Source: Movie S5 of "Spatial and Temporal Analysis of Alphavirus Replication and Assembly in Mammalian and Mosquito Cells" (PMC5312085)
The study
The authors tag proteins of Sindbis virus, a mosquito-borne alphavirus, with fluorescent proteins and use live imaging and electron microscopy to compare how the virus replicates and assembles in mammalian (BHK) and mosquito (C6/36) cells.

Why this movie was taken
It is part of the live imaging of infected mosquito cells. C6/36 cells (Aedes albopictus) were infected with virus carrying mCherry on the envelope glycoprotein E2 (red) and stained with LysoTracker blue, which labels acidic vesicles (blue). Magenta is overlap of red and blue; grey is the transmitted-light (differential interference contrast) image. Single panel, confocal microscope, 60x objective, 30°C. The green arrows were added by the authors to point out vesicles. The printed clock runs from about 2 s to 7 min 37 s, about 2 s per frame over 230 frames. Scale bar 10 µm. The time after infection is not stated for this movie.

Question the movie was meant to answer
Where is the viral glycoprotein relative to acidic vesicles in infected mosquito cells, and how do the labelled vesicles behave over time?

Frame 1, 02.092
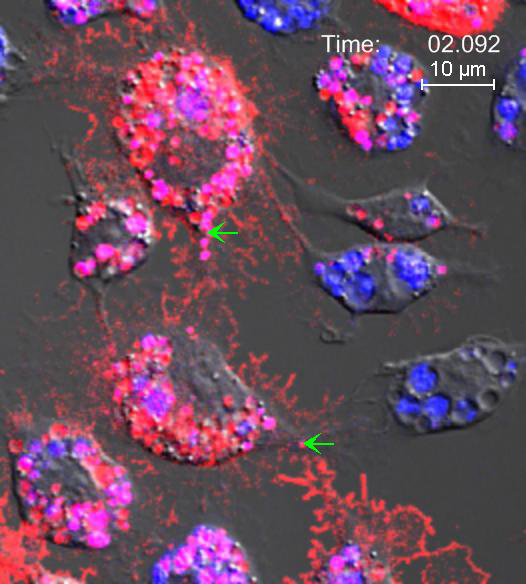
These mosquito cells are making Sindbis virus. In alphavirus infections generally, E2 is made in the ER, matures through the Golgi and reaches the plasma membrane, where nucleocapsids bud. Mosquito cells also hold glycoprotein and virions in internal vesicles and can survive as persistently infected cells. Here E2-mCherry follows the envelope protein while LysoTracker reports acidic lumens, probably late endosomes and lysosomes, so the movie can test whether E2 carriers are acidic and whether they travel.

Infection is already well established but uneven. Some cells are packed with E2 vesicles about a micrometre or more across, many of them also acidic, while neighbours hold large acidic vacuoles with little E2. Some E2 vesicles lack LysoTracker, so the E2 compartments are mixed. mCherry tolerates low pH, so overlap cannot tell whether E2 is being stored, exported or degraded, nor whether it is in virions.

E2 also marks fine branched structures around the heavily loaded cells, probably thin membrane extensions or material left on the substrate. At the upper arrow, a row of E2-positive acidic vesicles projects from a loaded cell; at the lower one, a small E2 spot lies along a thin process. Whether either moves cannot be judged yet.

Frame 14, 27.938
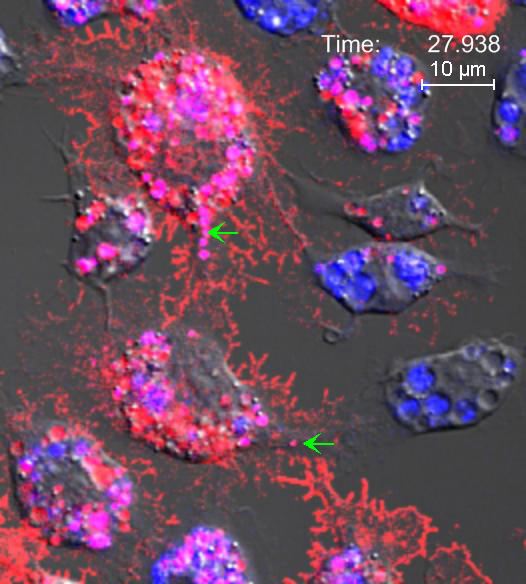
Over these 26 s most E2 compartments stay in place, which suggests the loaded cells are holding a stable, crowded population of vesicles rather than rapidly exporting or consuming them. The acidic E2 vesicles at the upper arrow keep their order and nearly their spacing, without detaching or travelling along the extension.

The small E2 spot at the lower arrow creeps about 1 µm toward its cell body, steadily and slowly. In other cells, motor-driven vesicles often move at around 1 µm/s. E2 vesicles at the adjoining cell corner shift the same way by a similar amount, so the process and cell margin are probably drawing in and carrying the spot, though slow transport remains possible.

The branched E2 network becomes sharper around several separate cells at once. That probably reflects a focal shift toward the coverslip rather than sudden outgrowth or E2 release, and would place the network near the basal surface.

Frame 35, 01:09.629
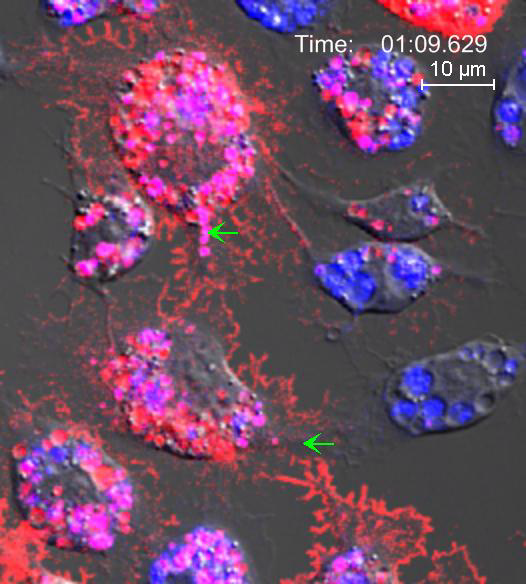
The small E2 spot at the lower arrow is now moving relative to its own cell. It travels about 2.5 µm inward along the process, faster in the second half of the interval, while the E2 vesicles at the adjoining cell corner shift only a few tenths of a micrometre. This weakens my earlier suggestion that the whole margin was drawing the spot in. Slow inward transport, perhaps by a minus-end-directed motor working against drag, now fits better, although local retraction of the process could also carry it.

A second E2 spot moves the opposite way. It sits on a thin bridge from the most loaded cell toward an E2-poor neighbour and advances about 1.5 µm outward, at roughly 0.035 µm/s, so E2 travels in both directions along processes. It shows little LysoTracker.

The crescent-shaped cell gathers E2 into a dense patch on its lower edge, largely without LysoTracker, probably folded surface membrane. The acidic vesicles at the upper arrow stay attached and in order. The branched network softens around several cells together, which suggests a small focal shift.

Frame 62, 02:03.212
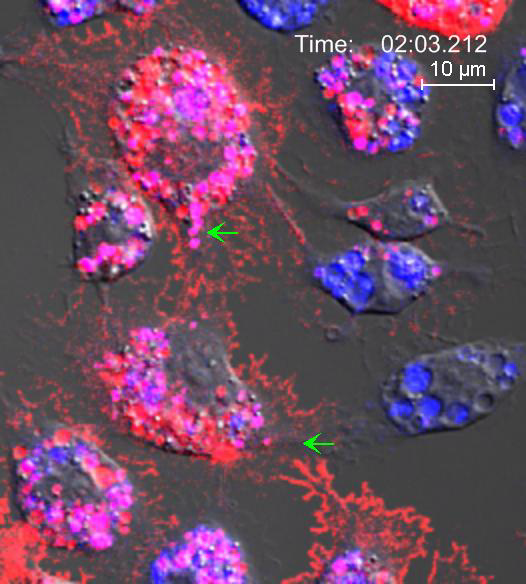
The loaded cell at the upper arrow is repositioning its acidic E2 vesicles as a linked group. The row stays in order and attached while its far end swings about 1.5 µm sideways and draws about 1 µm closer to the cell body. The shift is gradual, and the row's base moves the same way as the adjoining margin becomes more tapered. This suggests that the membrane extension holding the vesicles is bending and partly retracting, rather than each vesicle travelling along a track. Cytoskeletal remodelling is a likely cause, but the frames do not show it. There is still no export.

The small E2 spot at the lower arrow gains only about another 1 µm, slowing to about 0.02 µm/s. Crowding or tethering could slow it. The E2 patch beside it on the crescent-shaped cell's edge is still growing denser.

On the bridge, the E2 spot advances about 1 µm more toward the E2-poor neighbour. Other E2 along the bridge does not shift with it, so the spot is probably carried along the bridge rather than the whole bridge moving. Elsewhere, E2 and LysoTracker patterns largely persist.

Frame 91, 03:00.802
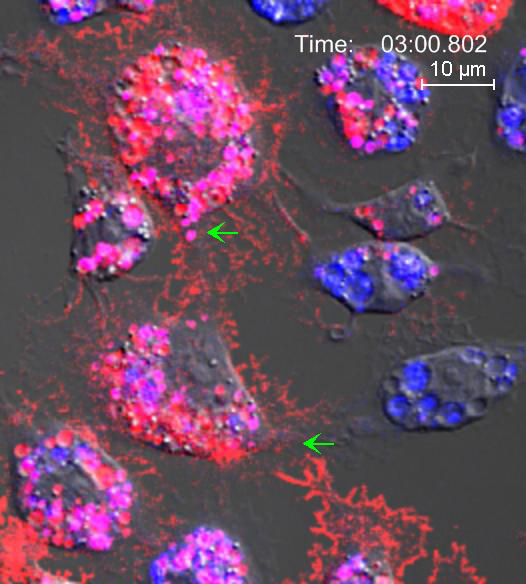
The loaded cell at the upper arrow keeps drawing its acidic E2 vesicles inward. The outermost vesicle retreats about 1 µm toward the cell body in the first 20 s or so, then nearly stops. The vesicles behind it bunch against the cell margin, leaving the last one slightly set apart. This uneven shortening suggests that retraction of the extension is combined with rearrangement inside it, so the vesicles are less rigidly linked than I proposed. LysoTracker still overlaps E2 in the outermost vesicle, so its lumen probably remains acidic as it moves.

The small E2 spot at the lower arrow runs inward again. It covers about 1.7 µm in the first half-minute, near 0.06 µm/s, then slows beside the crescent-shaped cell's corner, still distinct and carrying some LysoTracker. The earlier slowing was therefore a pause, not a final capture. A run, a stall and another run would fit intermittent motor activity or jerky retraction of the process, which the frames cannot separate.

The bridge's E2 spot gains about another 1 µm and is now the brightest E2 on it, still heading away from the loaded cell.

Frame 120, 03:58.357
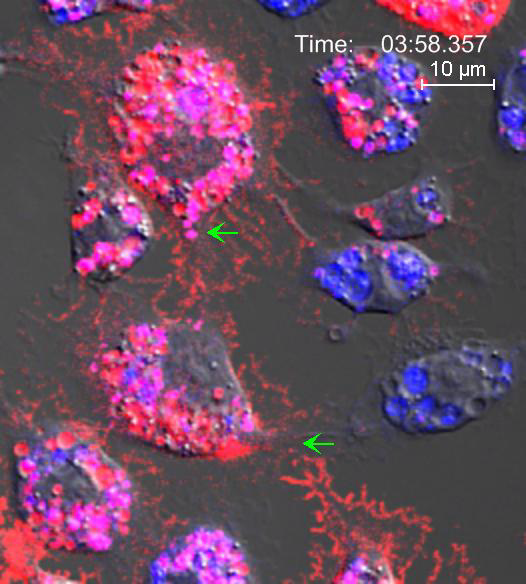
The loaded cell at the upper arrow has stopped drawing in its acidic E2 vesicles. Over nearly a minute the outermost one holds its place to within a few tenths of a micrometre, still next to its neighbour and LysoTracker-positive. The vesicles are now probably tethered or crowded at the cell margin.

The small E2 spot at the lower arrow reaches the crescent-shaped cell's corner and stays distinct until about 03:17, then can no longer be told from the dense E2 there. It may have joined the crowd or left the focal plane; no fusion is resolved. The dense patch does not grow overall but extends about 1 µm toward the process, while the corner's vesicles move slightly inward. With little LysoTracker, the patch probably remains folded surface membrane, here pushing out rather than simply gathering.

At the same cell's far edge, small E2 vesicles with LysoTracker signal, until now separate, come into contact. On the bridge, the leading E2 spot advances another 1 µm or so, beyond the E2-coated stretch, and stands alone near the neighbour. That makes outward transport more convincing than a shift in focus.

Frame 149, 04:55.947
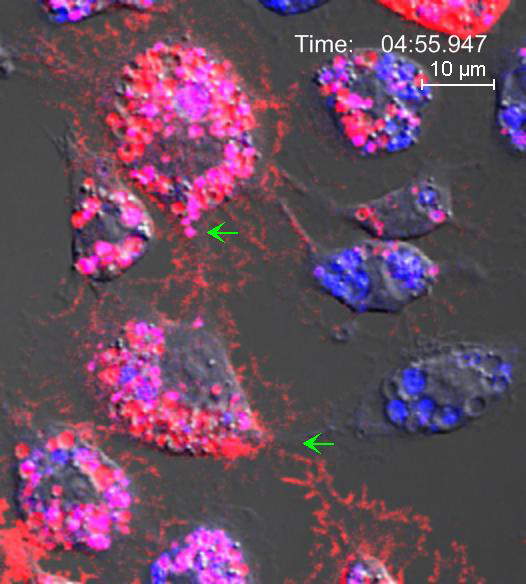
The loaded cell at the upper arrow is still holding its acidic E2 vesicles at the margin. For almost two minutes now the outermost one has shifted by no more than a few tenths of a micrometre, and it keeps its neighbours and its LysoTracker signal. Such lasting confinement points to tethering or crowding rather than a brief pause in transport.

The small vesicles at the crescent-shaped cell's far edge have gathered into one compact spot positive for E2 and LysoTracker. They could have fused or merely clustered below the resolution. At its corner, an E2 fringe with little LysoTracker spreads outward by about half a micrometre, as a re-spreading margin would.

The lone E2 spot on the bridge creeps a further 0.7 µm toward the neighbour, slower and dimmer than before.

The branched E2 network fades unevenly, strongly around the lowest cell, whose body draws back nearly 1 µm from its own branched margin, but little beside the most loaded cell. Focus alone does not explain that pattern; local thinning or withdrawal of membrane probably contributes.

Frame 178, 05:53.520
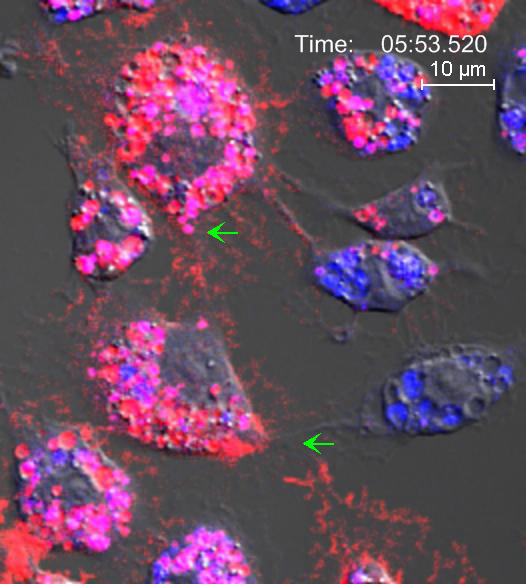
The loaded cells are still retaining their E2 compartments, with only slight local movement. At the upper arrow, the outermost acidic E2 vesicle edges about 0.5 µm closer to the cell body over the minute, in line with its neighbours. Its confinement is therefore slightly loose, as expected of a crowded or elastically tethered group. On the crescent-shaped cell, the vesicle cluster at the far edge slides about 0.5 µm, while the corner patch holds its place and stays largely without LysoTracker.

The E2 spot on the bridge covers about another 0.9 µm and comes to lie beside the margin of the E2-poor neighbour. In other work, long extensions from alphavirus-infected cells, mosquito cells included, contact other cells and may deliver virions without joining the two cytoplasms [PMC8399458]. This spot may be such cargo, but its contents are unknown and it has not visibly entered: the neighbour's large acidic vacuoles remain without obvious E2.

The branched network keeps fading, still least beside the most loaded cell. A focal shift probably adds to it, but does not account for the uneven loss.

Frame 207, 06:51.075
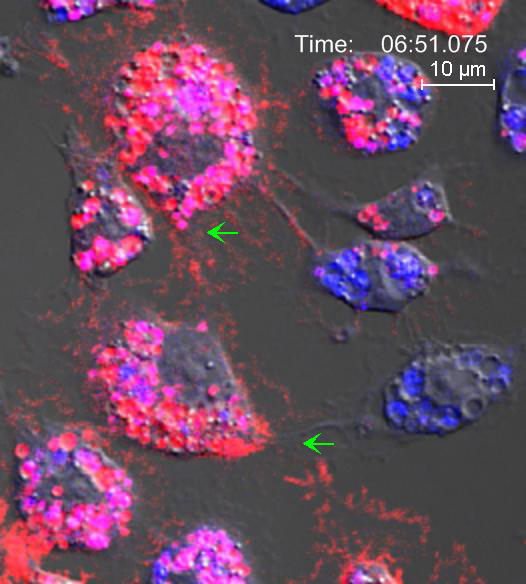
The loaded cell at the upper arrow is again repositioning its acidic E2 vesicles as a group. The outermost one creeps about 1 µm sideways and slightly inward over the minute, at roughly 0.02 µm/s, keeping its neighbours and LysoTracker signal. This gradual shared drift resembles the earlier bending of the extension, so the margin is probably remodelling and carrying the vesicles with it. The tether is therefore movable, and there is still no release.

The crescent-shaped cell's corner becomes active again: its E2 fringe grows more ragged and extends slightly outward, while the dense patch below keeps its size. That favours a small re-spreading or ruffling of the margin over steady retraction.

The bridge's leading E2 spot has almost stopped, gaining only about 0.3 µm beside the E2-poor neighbour. The slowing suggests it has reached the end of its path or the contact between the cells. The E2 behind it stays largely in place. The neighbour's large acidic vacuoles still show no obvious E2 gain, so the spot's approach does not yet amount to transfer.

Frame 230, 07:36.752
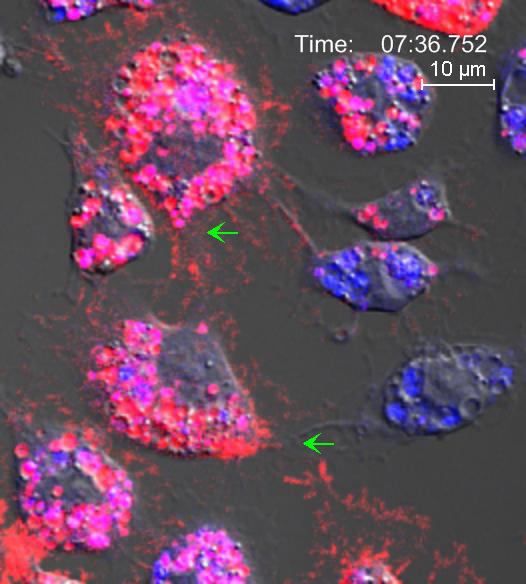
By the end of the movie, the infected cells have mostly kept their E2 compartments while adjusting their margins. At the upper arrow, the outermost acidic E2 vesicle drifts a few tenths of a micrometre further in the same direction, still beside its neighbours and LysoTracker-positive. This continued shared drift supports a remodelling margin carrying tethered vesicles, with no release seen.

The crescent-shaped cell's dense E2 patch persists at about the same area, while fine E2 projections about 1 µm long reach outward toward the process. They lack clear LysoTracker signal, so a ruffling or re-spreading surface membrane is likely, though small non-acidic vesicles remain possible.

The bridge's leading E2 spot stays parked at the E2-poor neighbour's margin, with no visible entry. LysoTracker in the nearby E2-poor cell's vacuoles is little changed overall, so the movie gives no clear sign that they lose acidity.

Overall, E2 occupies both acidic and non-acidic compartments. Most stay put, while a few carriers creep inward or outward along processes. Whether they store, export or degrade virus remains unresolved.

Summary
These mosquito cells hold Sindbis glycoprotein E2 in many vesicles, some LysoTracker-positive and some not, and E2 also marks branched membrane extensions around them, probably near the basal surface. Loading is very uneven: some cells are packed with E2, while neighbours have large acidic vacuoles and little E2. Vesicle movement was slow and local. The small E2 spot at the lower arrow moved about 7 µm inward along its process, in runs and a pause, and merged with dense E2 at the cell corner after about 03:17. The acidic E2 vesicles at the upper arrow stayed attached while their extension bent and shortened, mainly from 01:09 to about 02:25. They held nearly still until about 04:55, then drifted slowly; the outermost finished 5–6 µm from its start, nearer the cell body. A third E2 spot moved about 7 µm the other way, outward along a bridge from the most loaded cell, and parked at an E2-poor neighbour's margin from about 05:50. The crescent-shaped cell built a dense, largely non-acidic E2 patch on its edge in the first two minutes, then spread fine E2-bearing projections by 07:36. Small vesicles at its far edge gathered into one spot by 04:55. No release, entry or fusion was resolved.

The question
The movie answers this partly. Location is the clearer part: at 02.092 and in every later frame, E2 overlaps many acidic vesicles, yet E2 vesicles without LysoTracker and acidic vacuoles without E2 also occur. At one display threshold, a third to nearly half of the E2 area in the most loaded cell carries LysoTracker, and over 90% of its LysoTracker lies on E2, against about 5% or less in the two vacuole-rich, E2-poor neighbours. Behaviour is partly answered: most vesicles stay in place, and the ones that travel do so at well under 0.1 µm/s on average, inward at both arrows (02.092–03:00) and outward on the bridge (27.938–05:53). The frames do not separate motor transport from movement of the process or its membrane. A single plane with shifting focus cannot follow every vesicle, and overlap alone cannot show virions, export, storage or degradation.

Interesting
1. An E2 spot with little LysoTracker crept outward along the bridge, fastest early (about 0.035 µm/s) and almost stopped by 06:51 beside an E2-poor cell. Its path is clear; its contents, motor and fate are not. In other work, long extensions of alphavirus-infected cells, mosquito cells included, are linked to direct cell-to-cell passage of virions [PMC8399458]. Capsid and E2 double labels, a membrane marker, cytoskeletal inhibitors and electron microscopy of the contact would test this.

2. E2-poor cells keep large acidic vacuoles beside heavily loaded neighbours throughout. This could reflect different infection stages, restriction of the virus, or a pre-existing cell state. The difference is clear, its cause is not. Follow single cells from infection, with a replication reporter and LysoTracker.

3. The branched E2 network fades unevenly, much around the lowest cell, whose body draws back about 3 µm from its own margin, and little beside the most loaded cell, while E2 vesicles stay bright. Local withdrawal or thinning of membrane probably adds to focus changes. Z-stacks or TIRF with membrane and actin markers would separate them.

